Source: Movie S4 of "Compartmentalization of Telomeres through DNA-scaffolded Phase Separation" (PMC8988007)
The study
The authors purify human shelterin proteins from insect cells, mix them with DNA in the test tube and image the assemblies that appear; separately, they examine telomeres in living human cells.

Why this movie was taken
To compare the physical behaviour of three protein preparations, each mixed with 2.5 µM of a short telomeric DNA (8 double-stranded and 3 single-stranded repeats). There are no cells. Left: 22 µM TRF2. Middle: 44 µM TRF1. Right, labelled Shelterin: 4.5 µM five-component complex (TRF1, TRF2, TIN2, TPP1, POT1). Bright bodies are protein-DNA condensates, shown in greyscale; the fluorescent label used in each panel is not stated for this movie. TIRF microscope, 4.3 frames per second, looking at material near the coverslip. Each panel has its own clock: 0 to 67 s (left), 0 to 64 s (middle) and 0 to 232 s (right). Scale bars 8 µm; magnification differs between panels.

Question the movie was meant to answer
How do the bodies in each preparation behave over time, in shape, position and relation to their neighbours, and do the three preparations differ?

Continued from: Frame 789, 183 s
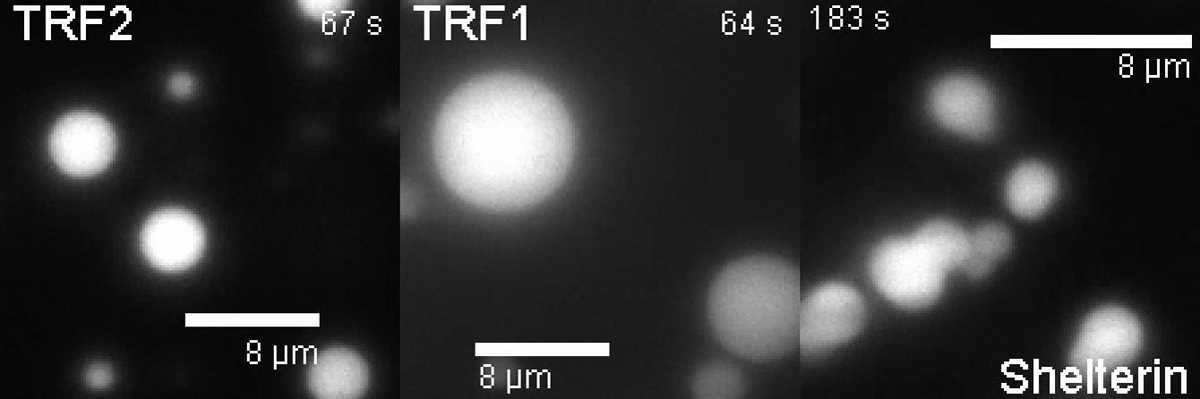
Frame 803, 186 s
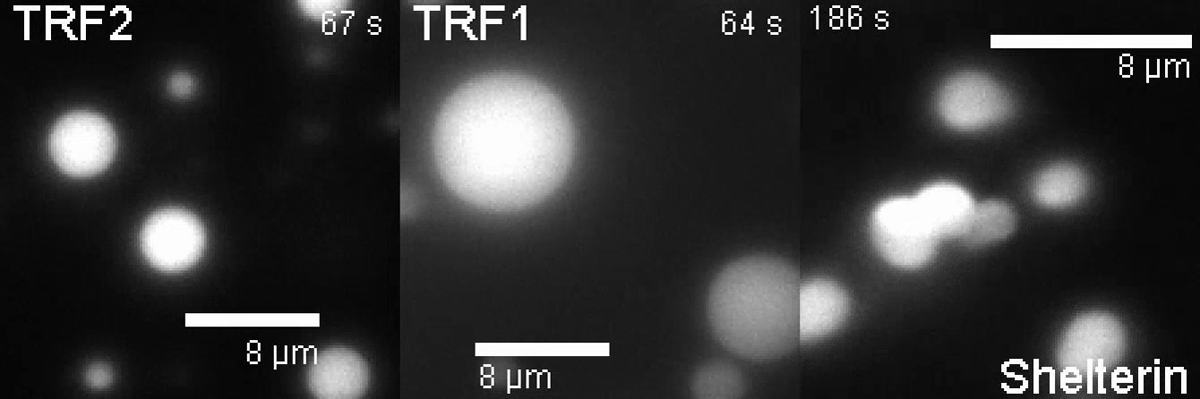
The shelterin cluster keeps rolling with its lobes in place, and another near miss ends without a new attachment. The free oval comes within about 2.3 µm of the doublet's outer lobe (centre to centre) near 185 s, then is back at about 2.8 µm by 186 s with a gap still visible. Its long axis swings from nearly upright to nearly level while it stays oval, which supports true elongation and slow relaxation. The egg-shaped body also turns, its tapered side moving from downward to sideways without rounding.

Within the cluster, the middle lobe brightens sharply by 185 s. By 186 s the bright area also covers the upper part of the large body, leaving its lower part dimmer. The cluster's mean signal rises by more than a tenth over 182 s while its outline does not shrink and free bodies nearby barely change. Material crossing the joints would not brighten the whole, and stacking in depth should shrink the outline. Local illumination, from tilting toward the glass or from light guided through neighbouring condensates, is therefore likelier. The doublet's second lobe fades to haze beneath the first, so its notch cannot be judged here. The chain still has the same order, consistent with crosslinks that rearrange slowly.

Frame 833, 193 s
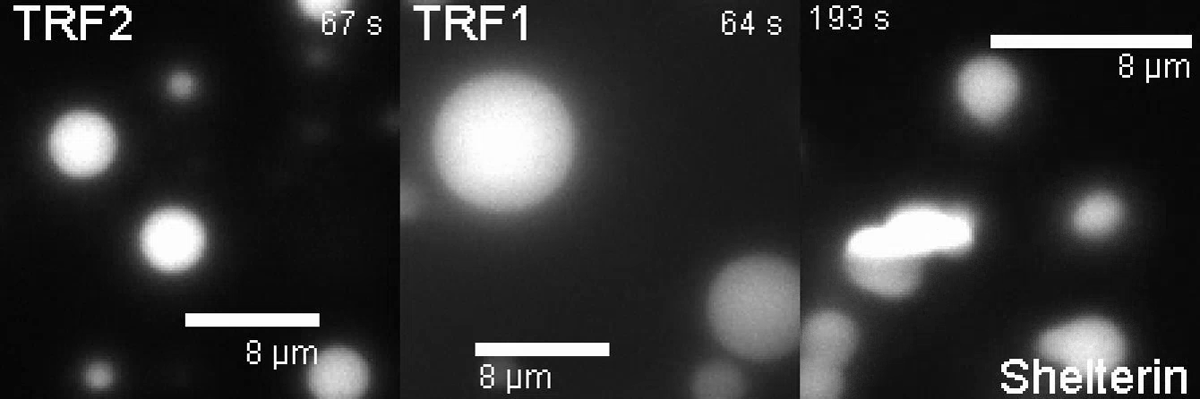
The shelterin cluster keeps rolling without merging while its bright areas flicker. The middle lobe is bright at 186 s, dim at 187-189 s and bright again by 191 s. By 193 s a sharp-edged bright band runs along one side of the large body, the middle lobe and the doublet. Protein-DNA flow would not reverse within a second or two, and simple overlap in depth does not explain a band crossing several members. The band stays within about 20° of level, as earlier strips did, so light arriving from one direction and guided through the condensates is the likeliest cause, with tilting toward the glass another possibility. The doublet's notch cannot be judged here.

The egg-shaped free body supplies firmer evidence. It looks round at 187-191 s, then its taper reappears, now pointing downward, as expected of an unequal, unrelaxed shape turning end-on. The free oval drifts to over 5 µm from the doublet without attaching. The two-lobed assembly, which had slipped partly out of view at the field edge, comes back beside the cluster. It is still unmerged nearly 40 s after it first appeared, again consistent with crosslinks that rearrange slowly.

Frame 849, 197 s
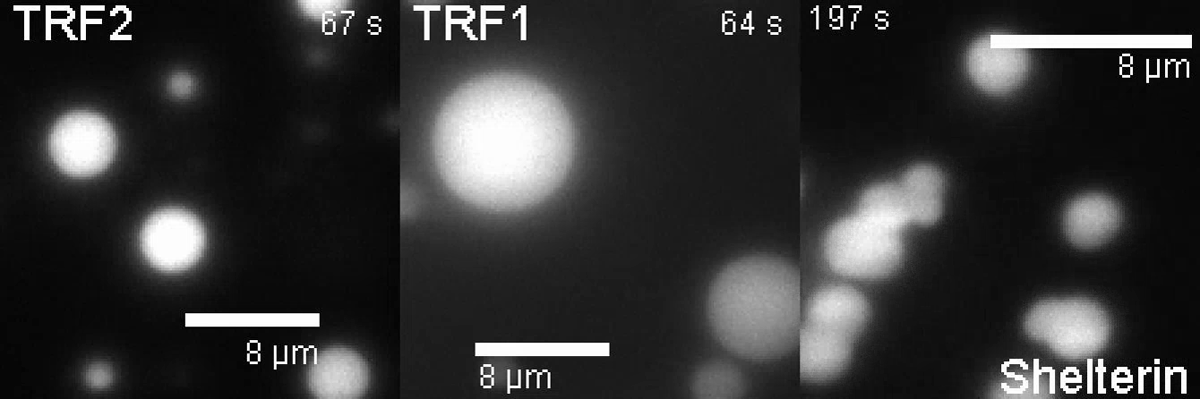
The shelterin cluster comes through its bright phase with every lobe still distinct, which supports my reading at 193 s that the band was an effect of illumination, not of material moving. The band leaves the doublet by 195 s, then shifts along the middle lobe and across the large body, and is mostly gone by 197 s. Meanwhile the chain swings by roughly 15-20° with its members in the same order. The doublet's notch, hidden at 193 s, is clear again, with lobes roughly 1 µm apart more than 150 s after attachment. Crosslinks therefore probably still hold the surfaces while exchanging too slowly for coalescence.

The two-lobed assembly beside the cluster closes on the large body from about 3.4 to 2.8 µm, centre to centre, but a thin dark gap means attachment is untested. Another free body, tapered at 194 s, turns to show unequal lobes by 197 s. The egg-shaped body looks nearly round again, probably seen end-on.

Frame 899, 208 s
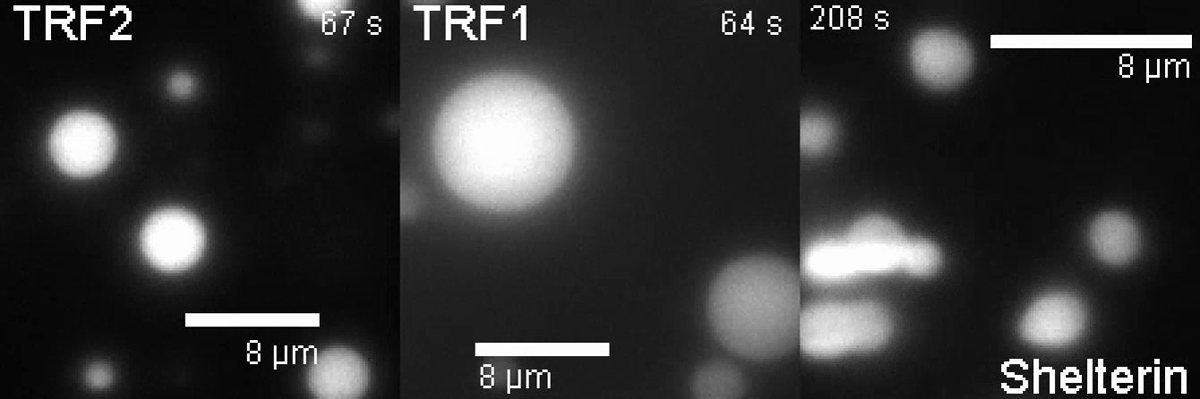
The shelterin cluster rolls again without merging. Its chain swings by roughly 40°, mostly by 204 s, to lie nearly level with its members in the same order. The tip doublet loses its notch during the swing, but by 204 s it is a round lobe no wider than one of its earlier lobes. A merged droplet should be wider, so the second lobe is probably hidden end-on. Part of the large body blurs near 202-204 s as it tips in depth. The sharp bright band also returns, sliding from the middle lobe to lie straight across several members by 208 s, again probably illumination rather than protein-DNA flow.

The free unequal-lobed body shows how misleading one view can be: it tapers at 200 s, looks nearly round at 207 s, then oval at 208 s. Turning explains this reversal better than coalescence. The egg-shaped body likewise shows its taper at 199-202 s, then looks round again. The two-lobed neighbour levels beside the cluster with a dark gap remaining, so no attachment is seen. Slow crosslink exchange still fits.

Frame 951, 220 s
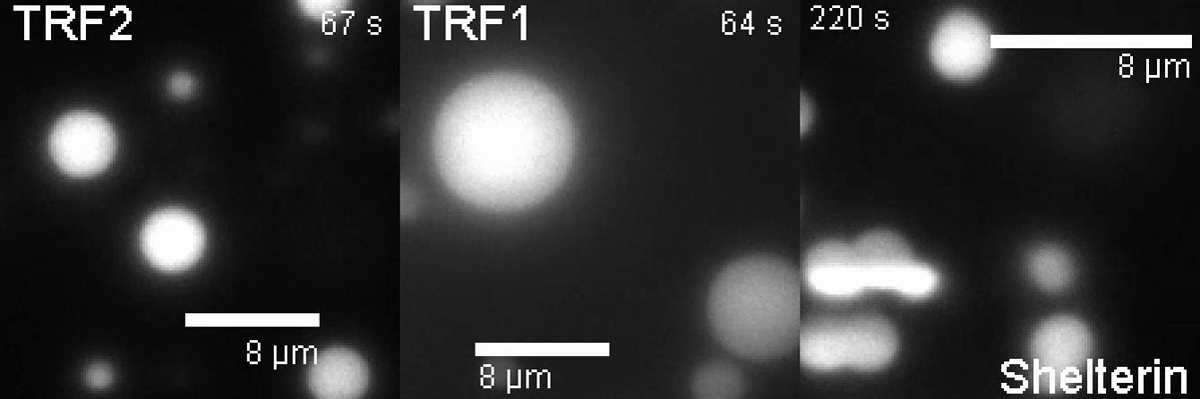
Shelterin condensates keep colliding by diffusion without fusing, and two close approaches here end without a lasting attachment. The two-lobed assembly swings one lobe up beside the cluster by 214 s, leaving only haze between them. By 220 s it lies level again with a dark gap, so any touch was too brief or too weak to crosslink the surfaces, or the two were at different depths. The two free bodies close from about 4.1 to 2.8 µm, centre to centre, by 216-218 s. The smaller then blurs and the distance reaches about 3.1 µm, so it probably drifted off in depth.

The larger free body looks round at 213-216 s, then tapers again at 218 s. The egg-shaped body's taper likewise returns at 213-218 s and is lost by 220 s. Both reversals fit unrelaxed shapes turning.

The cluster keeps its lobe order. The sharp band breaks into patches at 218 s and is continuous again at 220 s, too quickly for protein-DNA flow, so illumination remains likelier. The doublet's notch cannot be judged at 220 s.

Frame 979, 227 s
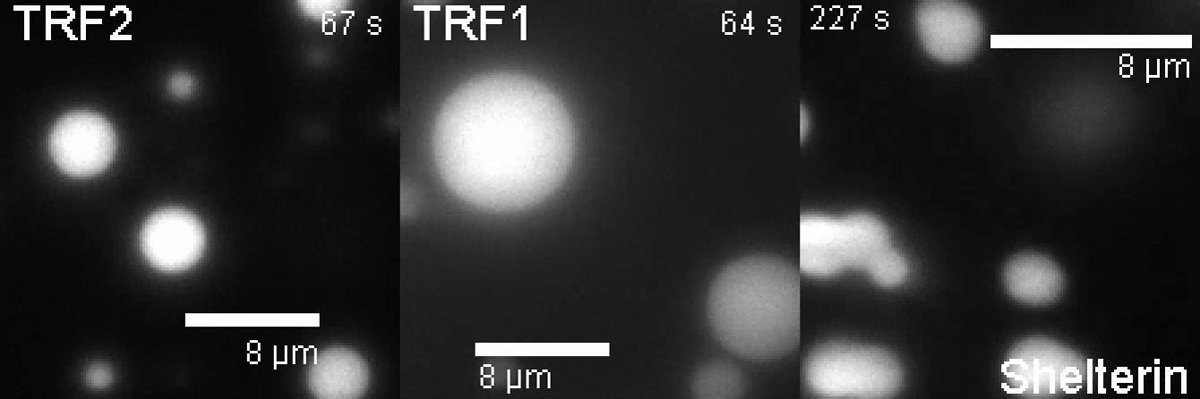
Shelterin condensates again meet without fusing, and even close passage does not guarantee sticking. The smaller free body comes back into focus at 222 s, about 2.7 µm from its larger neighbour (centre to centre) with almost no gap between them, then is roughly 3.5 µm away by 227 s. If they touched, too few crosslinks formed to hold them. The smaller body is a clear oval whose long axis swings from oblique to nearly level by 225-226 s, so it is probably an unrelaxed shape and not a sphere.

The cluster loses its bright band between 222 and 223 s, far too fast for protein-DNA flow, leaving the large body, middle lobe and tip in order. The tip keeps a notch against the middle lobe over 180 s after the doublet attached, though its second lobe is not resolved. The two-lobed neighbour tilts, shows its waist at 224-225 s, and moves away unattached. Slow exchange across contacts remains the likeliest explanation.

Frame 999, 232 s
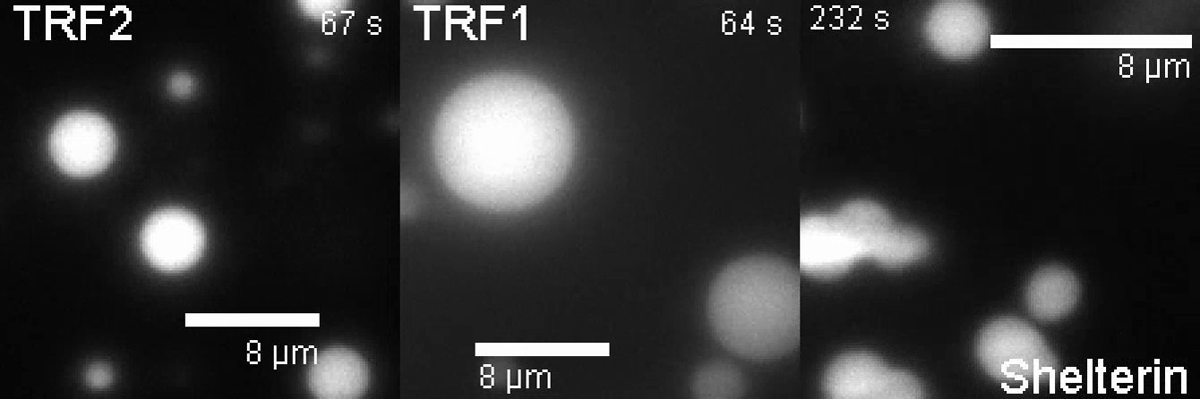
Shelterin condensates end the recording as clusters and free lobed bodies, with no coalescence seen in nearly four minutes, whereas TRF2 and TRF1 droplets fused and rounded within about 30 s. The two free bodies meet again: their centres close from about 3.5 to 2.7 µm by 228 s, then stay 2.7-2.9 µm apart to the end while the line between them swings by roughly 20°. They may have begun to stick, but a thin gap seems to remain. The smaller body turns from oval to nearly round, and the egg-shaped body loses its taper after 230 s, both probably seen end-on.

The cluster keeps its large end, middle lobe and tip in order as the tip swings toward level, with notches still visible nearly 190 s after the doublet attached. The bright band's return by 230 s is again probably illumination. The two-lobed neighbour drifts off unattached.

Shelterin's multivalent crosslinks probably hold surfaces once engaged but rearrange too slowly for liquid-like fusion, as in a gel or very viscous material. Differing concentrations prevent assigning this to TIN2, TPP1 or POT1 alone.

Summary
Shelterin proteins can grip several telomeric repeats and each other, so with DNA they condense into dense bodies, already present at 0 s. In TRF2, two bodies touch, open a neck by about 7 s, form an oval by 15 s and are nearly spherical by 27-35 s. In TRF1, a smaller body meets a large one at 7-10 s, flows in as a bulge and is almost round by about 30 s. Surface tension probably drives both fusions while contacts break and re-form.

Shelterin bodies meet by diffusion but stay distinct. Two already lie joined by about 5 s, and a doublet attaches at about 44 s. By 97 s the cluster has at least five members, which turn together in a constant order and keep notches to 232 s. Another two-lobed assembly stays unmerged from about 154 s to the end, and several approaches end without lasting attachment. Shelterin's crosslinks probably hold touching surfaces but rearrange too slowly for fusion, as in a gel or a very viscous fluid.

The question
The movie answers the descriptive question clearly: the three preparations differ. The TRF2 and TRF1 bodies that make contact fuse and round up within about 30 s (0, 15, 27 and 35 s). They then stay round, TRF2 nearly still and TRF1 drifting. Shelterin bodies adhere, tumble as clusters and keep their lobes (56, 147, 197 and 232 s).

It answers why they differ only partly. Each single protein shows one clear fusion, protein concentrations differ, and shelterin bodies turn through the focal plane, so some contacts and shapes are ambiguous. Level bright strips that cross shelterin clusters are probably an illumination effect and report no movement of material. Very slow liquid and true solid cannot be separated, nor can the effect be assigned to TIN2, TPP1 or POT1.

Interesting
1. Shelterin is far slower even after allowing for size. The ovalness of the 4 µm TRF2 droplet falls to about a third in roughly 8 s, and that of the 9 µm TRF1 droplet equally fast. The shelterin doublet's 1.5 µm lobes stay roughly 1 µm apart, within about a tenth, from 30 to 168 s. That implies relaxation at least some 40-fold slower than TRF2 per micrometre, suggesting high viscosity or elasticity. In simulations of other condensates, long-lived bonds between binding sites arrest merging (PMC11788481). I am fairly sure of the gap, less of the number. FRAP and controlled fusion in optical traps, at matched concentrations, would test it.

2. Individual shelterin lobes have smooth, often round outlines yet do not merge. They may form as fluids and then harden, perhaps leaving arrested fusions. In this study's movie of shelterin droplets settled on a DNA-coated slide, outlines are also round, and a 0.9 µm droplet beside a 3.6 µm one keeps its distance for about an hour, though the surface may pin them. I am moderately unsure, since turning changes apparent shape: the disc at 147 s proved to be lobed a second later. Imaging from the moment of mixing, and bringing bodies of known age together, would show whether fusion is lost with time.

3. Close approaches in shelterin at 100, 136, 185 and 222 s do not lead to sticking. Two TRF1 droplets also come within about 0.3 µm at 60-61 s and part, so a near miss is not peculiar to shelterin. Joining may need true contact, free binding sites or time for the solution between surfaces to drain. Confidence is low because depth is unknown. Fast 3D imaging while varying salt and DNA-to-protein ratio could measure sticking probability.

